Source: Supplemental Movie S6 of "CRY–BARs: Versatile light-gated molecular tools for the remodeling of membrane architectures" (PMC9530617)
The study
The authors fuse the I-BAR domain of MTSS1, which binds the membrane lipid PIP2, to the plant photoreceptor Cry2, which self-associates and binds its partner CIBN in blue light. They test these single-chain fusions in HEK293T cells and in cultured mouse neurons.

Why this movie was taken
It tests the fusion in neurons together with a membrane anchor. A process of a cultured neuron from newborn mice (called cortical in the methods, hippocampal in the figure legend) co-expresses Cry2-mCherry-I-BAR and CIBN-GFP-CAAX, a plasma membrane-anchored Cry2 partner. Live widefield fluorescence, one greyscale panel. The channel is not stated for the movie; it is probably mCherry, as imaging includes a period without blue light. No blue light from 0:00 to 5:00 min:s; from 5:30 to the end, a 50 ms pulse of 470 nm light every 30 s. The clock runs from 00:00 to 15:30; frames appear to be 30 s apart. 'BLUE LIGHT' is printed during illumination. Scale bar 10 µm.

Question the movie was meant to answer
Does the neuronal process, or the fluorescent signal in it, differ between the periods without and with blue light, and if so how, where and when?

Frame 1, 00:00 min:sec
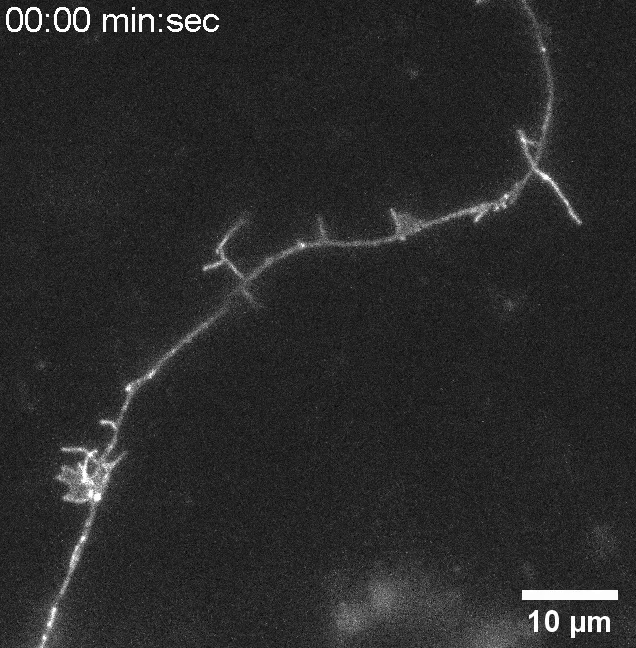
A living neuron extends this thin process, probably an axon given its slender, even calibre, and it is exploring its surroundings through side protrusions. In neurons generally, bundled actin pushes out filopodia, branched actin spreads flat veils between them, and retrograde flow and disassembly pull both back. MTSS1's I-BAR domain is a curved dimer that binds PIP2 on the inner leaflet and favours outward-bulging membrane, linking lipid to actin-based protrusion. Here it is fused to Cry2, while CIBN-GFP-CAAX sits in the plasma membrane. Blue light should make Cry2 both self-associate and bind CIBN, concentrating I-BAR domains at the membrane; the test is whether that changes the process's shape or the fusion's distribution.

In this first dark frame the process already carries simple and branched filopodia several micrometres long, a small triangular veil along the shaft and a larger spiky, lamella-like fan. Protrusion therefore does not need the light. Signal, probably Cry2-mCherry-I-BAR, is as strong in many thin filopodia as in the thicker shaft, which suggests that some fusion is already membrane-bound through PIP2, since a purely cytosolic protein should look dimmer there. The few bright spots could be local thickenings, vesicles or pre-existing clusters.

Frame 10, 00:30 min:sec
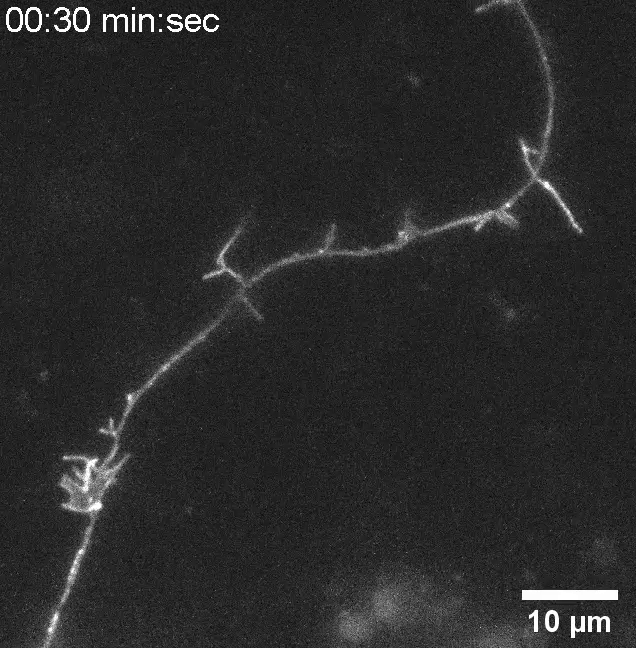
The process remodels its actin-rich protrusions quickly without any blue light, so the dark baseline is already dynamic. Within 30 s the triangular veil on the shaft collapses to a narrow spike over a compact, brighter base. This is probably branched actin being disassembled and drawn back, with its membrane and bound fusion gathering at the base, though folding of the veil could also brighten it. Nearby, the ragged patch beside the branch point reorganises into a small splayed protrusion, and further along the shaft a short hooked filopodium becomes forked. The large fan keeps its footprint while its ribs stand out more clearly.

The long branched filopodia largely persist, probably because their bundled actin is more stable or their tips adhere. Two bright spots on the shaft have faded while the one at the fan's base remains. The faded ones therefore look more like moving vesicles or passing thickenings than fixed clusters, though focus could contribute.

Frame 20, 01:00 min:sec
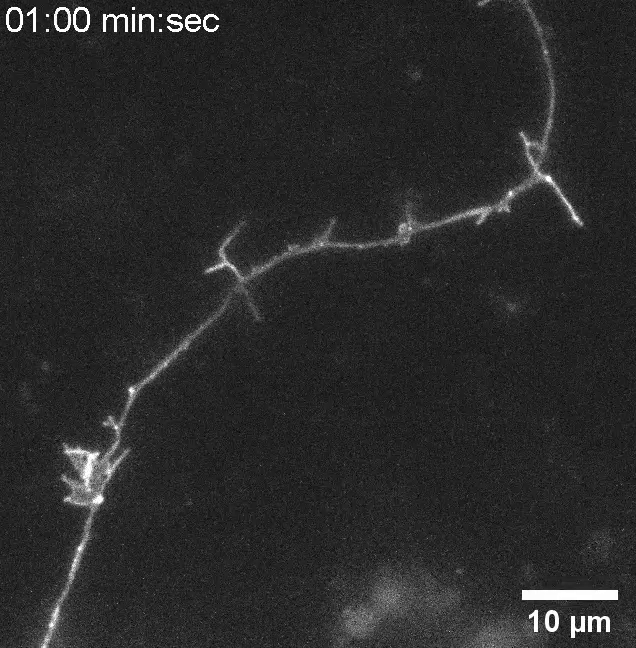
The neuron keeps trading one type of protrusion for another in the dark, most clearly in the large fan. Between its upper rib and its central rib, where separate spikes stood 30 s ago, a thin triangular web now fills the gap, while the lobe just below has drawn back and left a notch. Branched actin is probably spreading a veil between bundled ribs in one sector while retrograde flow and disassembly win in the next, so the fan turns over without a clear net gain.

Elsewhere, the splayed protrusion beside the branch point has shrunk to short stubs, and the forked filopodium near the fan has shortened. The collapsed veil's base is now a compact, ring-like knot, perhaps folded membrane, and a small bump has appeared further along the shaft. The long branched filopodia persist again, which supports their being more stable. The fusion stays along ribs and shaft without widespread new clusters, so later light effects must exceed this local turnover.

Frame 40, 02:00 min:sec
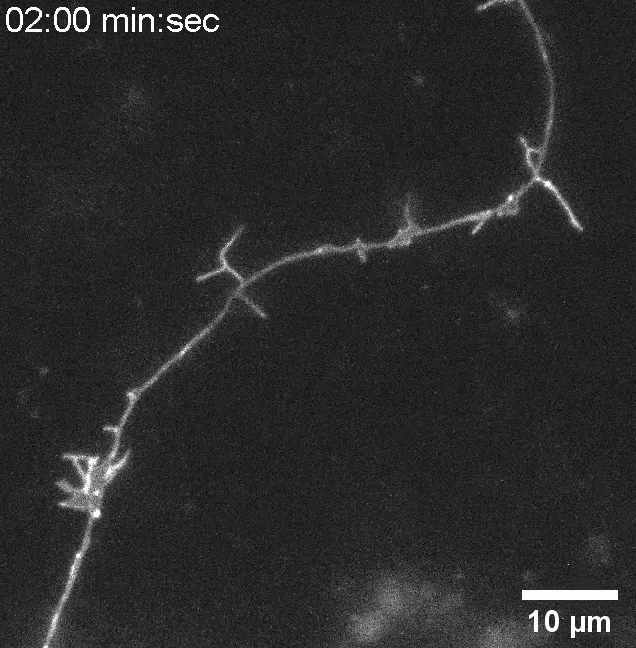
The neuron continues to cycle its actin protrusions in the dark, now with veils failing at some sites and reforming at others. In the large fan, the web that had spread between the upper and central ribs opens within 30 s and leaves bare ribs, while a single spike on the opposite flank broadens into a ruffle and then resolves into a forked spike by 02:00. Branched actin is probably filling in transiently around bundles that outlast it.

Along the shaft, a short filopodium vanishes as a small two-sided protrusion appears about 3 µm away, perhaps a new nucleation site or a travelling actin patch. The collapsed veil's knot spreads into a low triangular base again, and the stubs near the branch point regain a small veil, so these sites probably keep their capacity for actin assembly.

The fan's bright spot creeps roughly 1 µm down the shaft, so it is probably mobile cargo or membrane rather than a fixed cluster.

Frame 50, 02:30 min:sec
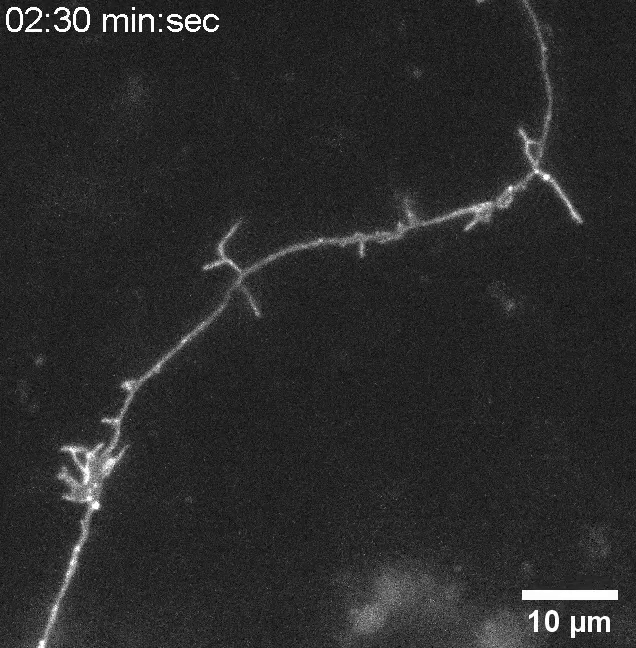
The neuron now turns a discrete protrusion into ruffling along the shaft, still without blue light. The former veil's base flattens as an irregular, lumpy edge appears between it and the small two-sided protrusion. That protrusion has lost one arm and kept a distinct filopodium on the other side. Branched actin may be spreading along this stretch of cortex, or slack membrane from the veil may be redistributing, and the movie cannot separate these. Toward the branch point, a veil fills in at the base of a short filopodium while the neighbouring small veil opens into a loop.

The fan gains a spike where its upper and central ribs meet, and the bump above it enlarges into a small bud. The long filopodium opposite the branched one pivots at nearly constant length, suggesting its tip is free rather than firmly adhered. The bright spot at the fan's base holds its place after its creep down the shaft, so it moves in short bouts, as cargo or a membrane swelling might.

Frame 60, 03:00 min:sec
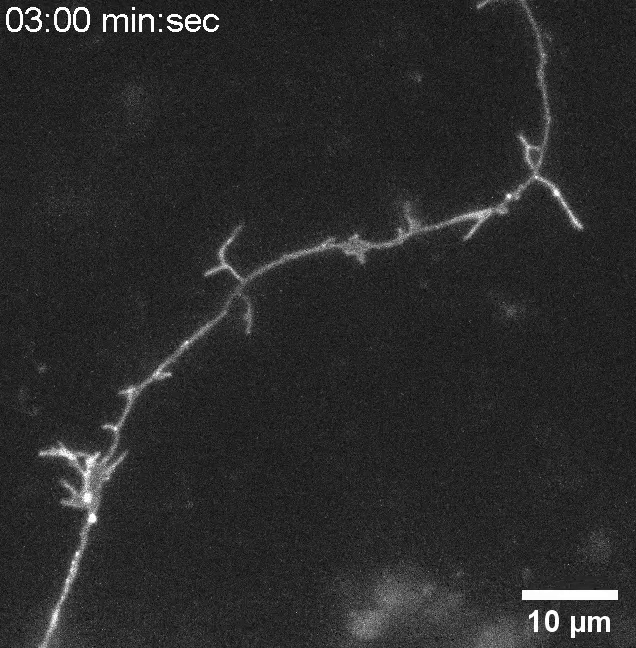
The neuron is now concentrating its actin growth at a few sites in the dark. The fan's upper rib lengthens by about 2 µm in 30 s and fills in as a small web where it forks, while the ragged lobe below thins to bare spikes and the opposite flank loses its thick patch. Bundle polymerisation probably outruns retrograde flow on one rib, as veils collapse on its neighbours.

Along the shaft, a small bump sends out a new spike and the nearby bud narrows into one. The lumpy ruffle smooths out, while the two-sided protrusion beside it becomes a compact, star-shaped patch, perhaps branched actin gathering there. Near the branch point, the loop closes and a veil withdraws to leave its filopodium.

A bright spot moves about 1.5 µm outward along the long filopodium there, suggesting mobile cargo or a travelling swelling. A second spot brightens inside the fan, so isolated bright spots can arise without blue light.

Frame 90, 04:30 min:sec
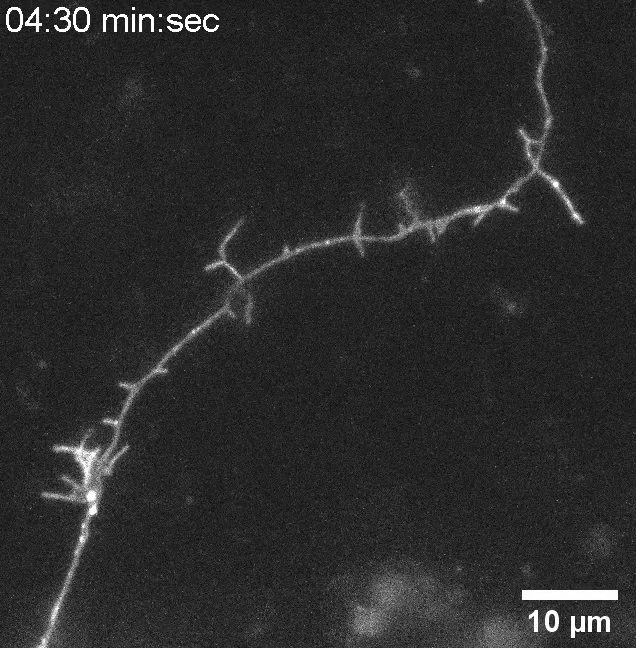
The neuron is now adding filopodia in the dark as well as exchanging them: outside the fan they rise from about 10 to 12. In the fan, the upper rib's web opens into crossed spikes by 03:30 and the rib shortens by about 1.5 µm. A lower rib meanwhile lengthens by about 2 µm, and by 04:30 a small web has refilled the upper part.

Along the shaft, the star-shaped patch resolves into two opposed filopodia, the longer about 3 µm. This supports the idea that actin gathers there first and is then bundled, though existing spikes may simply have emerged as the veil collapsed. Nearby, short comb-like protrusions form. Beside the long branched filopodium, the shaft and the curved filopodium opposite bend apart around a dim gap with a new spur; a thin membrane sheet may bridge them.

Beyond the branch point, the shaft changes from a smooth arc to a zigzag with short spurs. It is probably going slack or being pulled at new adhesions, without light.

The fan's two bright spots draw closer, and the inner one brightens. Fusion-rich membrane or cargo may be gathering there.

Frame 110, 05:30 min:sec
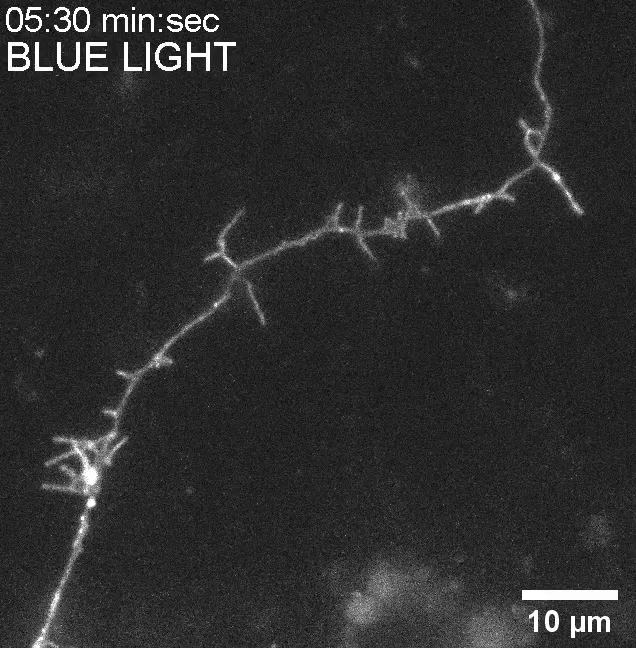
The neuron enters its first illuminated frame with protrusion already under way, so little here can be credited to light yet. In the dark up to 05:00, a lower fan rib draws back by about 2 µm, the dim gap beside the long branched filopodium widens, one of the opposed shaft filopodia starts lengthening and the shaft beyond the branch point stays kinked.

By 05:30 the rib has regained its length and a new rib extends above it. The curved, hazy filopodium beside the gap becomes straight, thin and about 5 µm long, probably as membrane around it collapses onto bundled actin. Along the shaft, a forked spike, a perforated veil and a small ruffle appear together. This is a busy interval, but each form has precedents in the dark.

Whether this image preceded the pulse is unknown. The fan's inner bright spot was already enlarging at 05:00, as the pair moved apart, and its bright core is larger again by roughly half at 05:30. The fusion shows no clear new clustering elsewhere along the process.

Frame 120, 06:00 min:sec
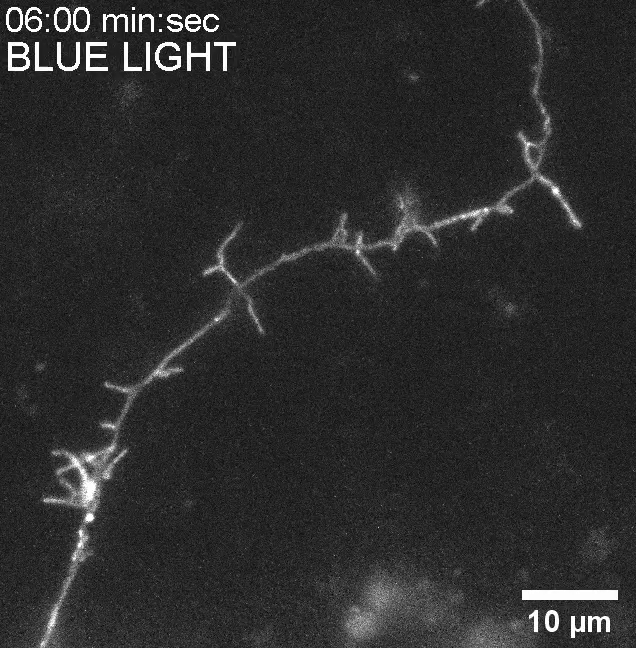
The neuron thins some of its veils into filopodia during the first interval that certainly follows a light pulse. Outside the fan, side filopodia go from about 13 to 17, more than in any dark frame, but mostly because short spikes lengthen, and the number was already climbing before light. The perforated veil collapses to short spurs beside the shaft, while the small ruffle nearer the fan resolves into a spike and the filopodium next to it lengthens by about 1 µm. Branched actin is probably disassembling as remaining filaments are bundled and extended. One of the fan's middle ribs shortens by roughly 1.5 µm, so growth is not uniform, and the long branched filopodia persist.

In other cells one pulse brings Cry2 to membrane-bound CIB1 within 2 s (PMC5601944), so recruitment may already have occurred. Yet this process shows no widespread new clusters, whereas in the study's movie of the fusion without the anchor, puncta line neuronal processes by this time. Further membrane binding would be hard to see, because much fusion is probably already on PIP2 and widefield cannot separate membrane from interior. The fan's inner bright spot elongates along a rib, but it was enlarging before illumination.

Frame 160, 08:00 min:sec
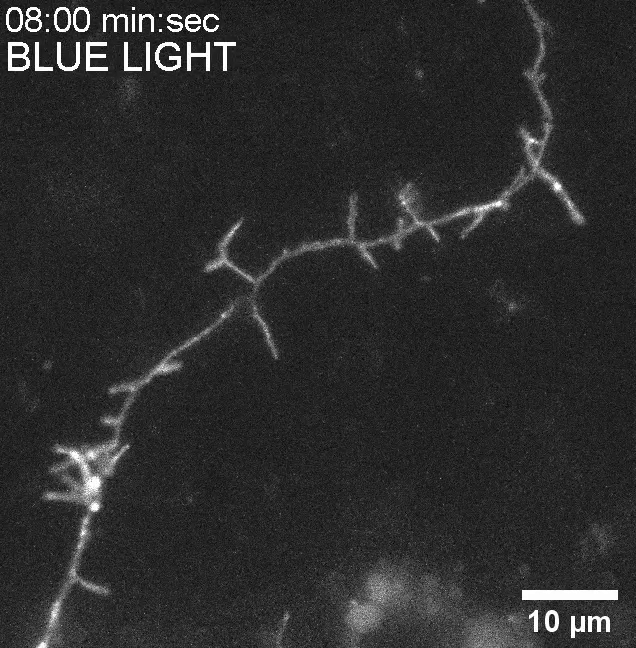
The neuron converts several broad or ruffled protrusions into single filopodia as pulses continue, while the fan becomes quieter. Just beyond the fan, the beaded, hazy stretch of shaft puts out a faint spike by 06:30 that bends and becomes a filopodium of about 4 µm. Along the shaft, the small veil and neighbouring spike merge, then resolve by 07:00 into one filopodium of about 5 µm. Probably branched actin disassembles as remaining filaments are bundled and extended. The filopodium opposite the branched one also ends about 1 µm longer, yet another near the fan pulls back to a knob by 07:30 and only partly re-extends, so growth is not uniform.

The shaft between the fan and the branched filopodium, which had held its line, starts to bow sideways from about 07:00, by just over half a micrometre so far. It may be going slack or being pulled by an adhesion.

The fan's outer ribs hold their length for two minutes, unlike the 2 µm swings in the dark. Light-recruited I-BAR might stabilise them, but one fan is weak evidence. The lower bright spot moves away from the inner one and back by nearly 2 µm in 30 s, supporting mobile cargo or membrane. The fusion still forms no widespread new clusters.

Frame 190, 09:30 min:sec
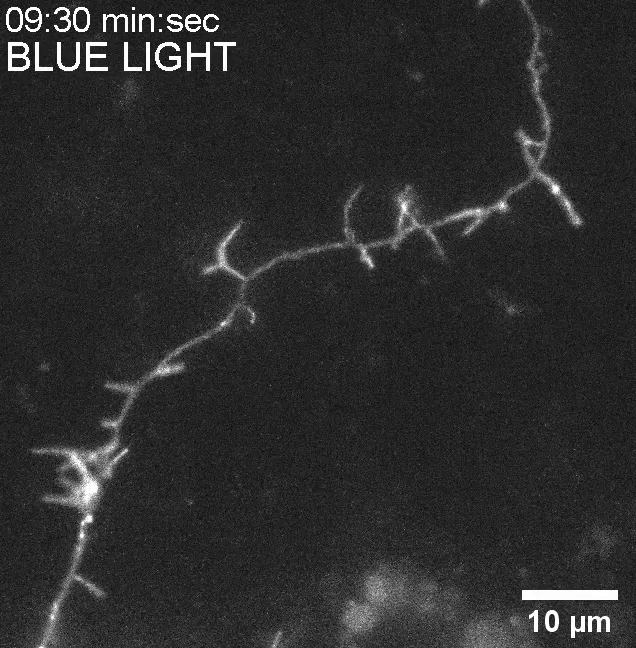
The neuron loses one of its longest filopodia while lengthening others, so the response under light is still not uniform. The filopodium opposite the branched one shortens from about 6 to 5 µm by 08:30, then drops to roughly 3 µm by 09:00 and stays as a small hook. Its actin bundle probably disassembled or was drawn back, and the curled tip suggests buckling. Nearby, the shaft's sideways bow grows to about 1 µm.

The ragged protrusion reorganises: by 08:30 a neighbouring spike extends up to meet it, so it stands on two struts, and by 09:00 its hazy tip gathers into a compact bright spot that persists. Folding membrane could concentrate the fusion there, or Cry2 may cluster locally.

In the fan, the upper rib extends by about 2 µm over the interval, while a central rib briefly projects as a spike at 08:30 and retracts by 09:00. This argues against light stabilising the ribs. Along the shaft, one filopodium lengthens to about 6 µm and then bends, and a neighbour near the ragged protrusion grows by about 1.5 µm.

The fan's lower bright spot moves nearly 2 µm from the inner one between 08:30 and 09:00, again suggesting mobile cargo or membrane. The fusion shows no process-wide clustering.

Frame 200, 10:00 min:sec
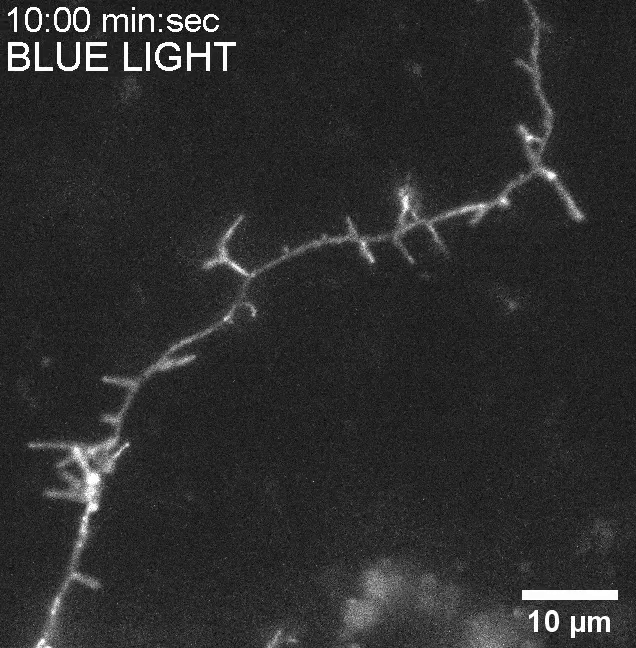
The neuron retracts another long filopodium while starting new ones close by, so under pulsed light it is still exchanging protrusions rather than simply gaining or losing them. The arched filopodium midway along the shaft shrinks from about 6 to 2 µm in 30 s, whereas its partner on the opposite side holds its length. Its actin bundle was therefore probably disassembled or pulled back individually, not by a process-wide signal. At the base of the ragged protrusion, a stub becomes a thin filopodium of about 3 µm, and small buds appear toward the branched filopodium. Beyond the branch point, the beaded edge of the shaft resolves into a short side spike. Nearer the fan, one filopodium grows by about 1 µm.

The curled hook neither disappears nor regrows. The bright spot on the branch-point filopodium moves roughly 1 µm back toward the shaft, reversing the outward travel seen in the dark and suggesting mobile cargo or a travelling swelling. The fan's paired spots draw about half a micrometre closer, with signal now bridging them, and the fusion forms no widespread new clusters.

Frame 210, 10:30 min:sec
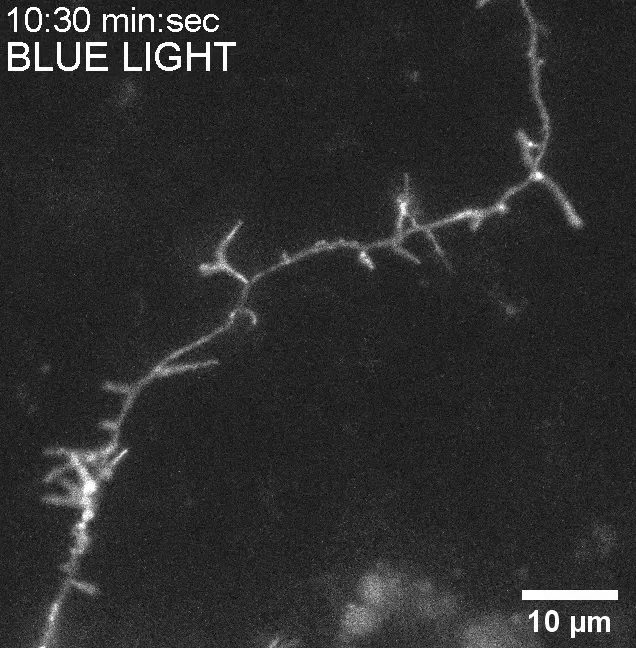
The neuron keeps exchanging protrusions under pulsed light, lengthening some filopodia as it removes others. On the shaft near the fan, a filopodium grows by about 2 µm, to more than 6 µm, in 30 s while its broad base thins, probably because branched actin gives way as its bundle extends. Another beside the ragged protrusion lengthens by about 1.5 µm, and that protrusion sends a thin spike nearly 3 µm out beyond its bright tip. Yet one of the opposed filopodia midway along the shaft disappears, as does the side spike beyond the branch point.

In the fan, the upper rib shortens by about 1.5 µm while the middle rib grows similarly. These opposite changes in neighbouring ribs argue against uniform stabilisation by I-BAR.

The bright spot on the branch-point filopodium reaches its base, continuing its inward travel. Below the fan, the shaft becomes lumpy, with extra bright beads. These may be cargo, membrane swellings or local Cry2 clusters, but similar clustering does not appear along the whole process.

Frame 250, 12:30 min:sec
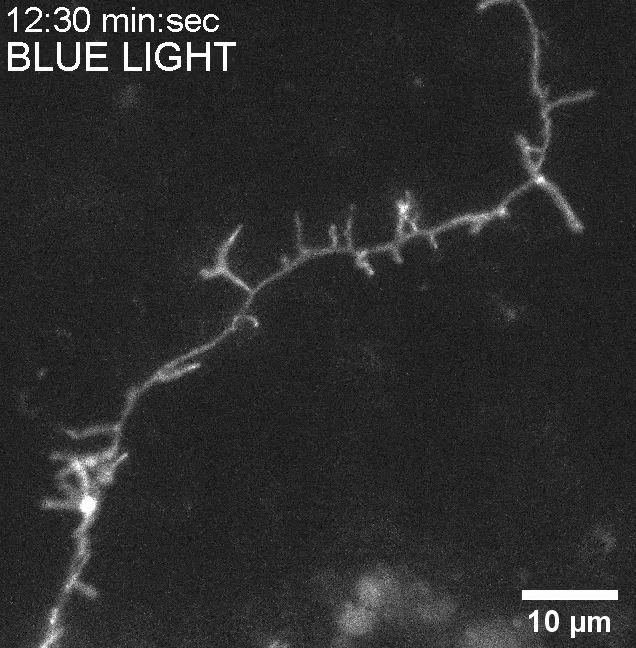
The neuron now starts new filopodia in a burst, the clearest local gain under light so far, while still withdrawing others. On the shaft between the branched filopodium and the ragged protrusion, where buds appeared earlier, three filopodia of about 2 to 4 µm emerge by 12:30. Beyond the branch point, a stub of about 2.5 µm at 11:30 becomes a filopodium of about 6 µm by 12:00, probably by rapid polymerisation of bundled actin, and settles near 5 µm. Beside the fan, a stub lengthens from about 1.5 to 5 µm. I-BAR recruited by light could favour such outward bulging, but the delay of several minutes and the dark turnover leave this unproven.

Losses continue: the filopodium that had lengthened on the shaft near the fan peaks above 7 µm at 11:00 and falls back to about 5 µm. The long filopodium beside the ragged protrusion shrinks to a stub, and its neighbour nearer the fan shortens by about 1.5 µm.

The fan's paired bright spots merge into one larger, brighter spot by 12:30, and the beads below smooth out. Fusion-rich membrane or cargo has probably coalesced there; a local Cry2 cluster is possible, but the rest of the process does not follow.

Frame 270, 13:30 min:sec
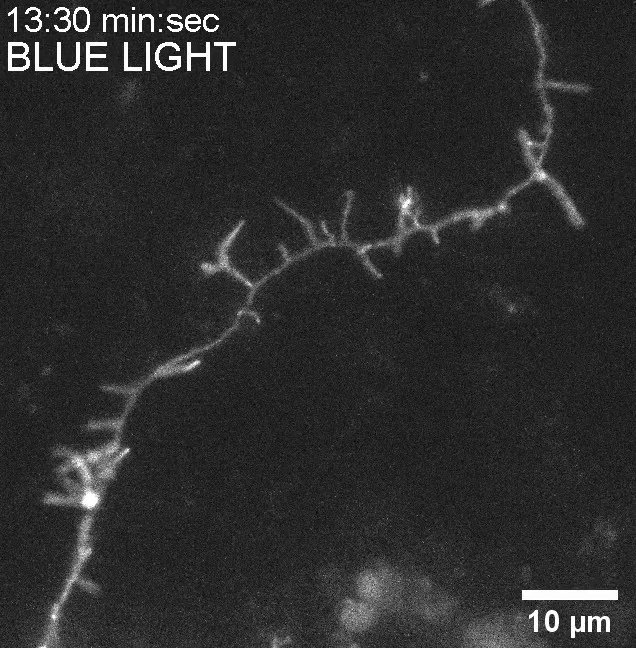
The neuron partly sustains its recent burst of filopodia, but each one still grows and shrinks on its own schedule. Of the three that emerged between the branched filopodium and the ragged protrusion, the one nearest the ragged protrusion extends from about 4 to nearly 7 µm by 13:00, then falls back to about 5 µm with a thickened tip. The middle one drops to a low stub and partly regrows, while the third tilts, bends and reaches about 6 µm. Bundle polymerisation and retrograde flow are probably balanced separately in each. Opposite them, a lumpy protrusion straightens and lengthens by about 1 µm.

Near the fan, a stub appears by 13:00 and becomes a 3.5 µm filopodium as its neighbour retracts by about 2.5 µm. Beyond the branch point, a filopodium keeps its length while its base shifts 1–2 µm along the shaft, so its root is not fixed.

The fan's enlarged bright spot persists, consistent with stable coalescence, but the fusion still forms no comparable clusters elsewhere.

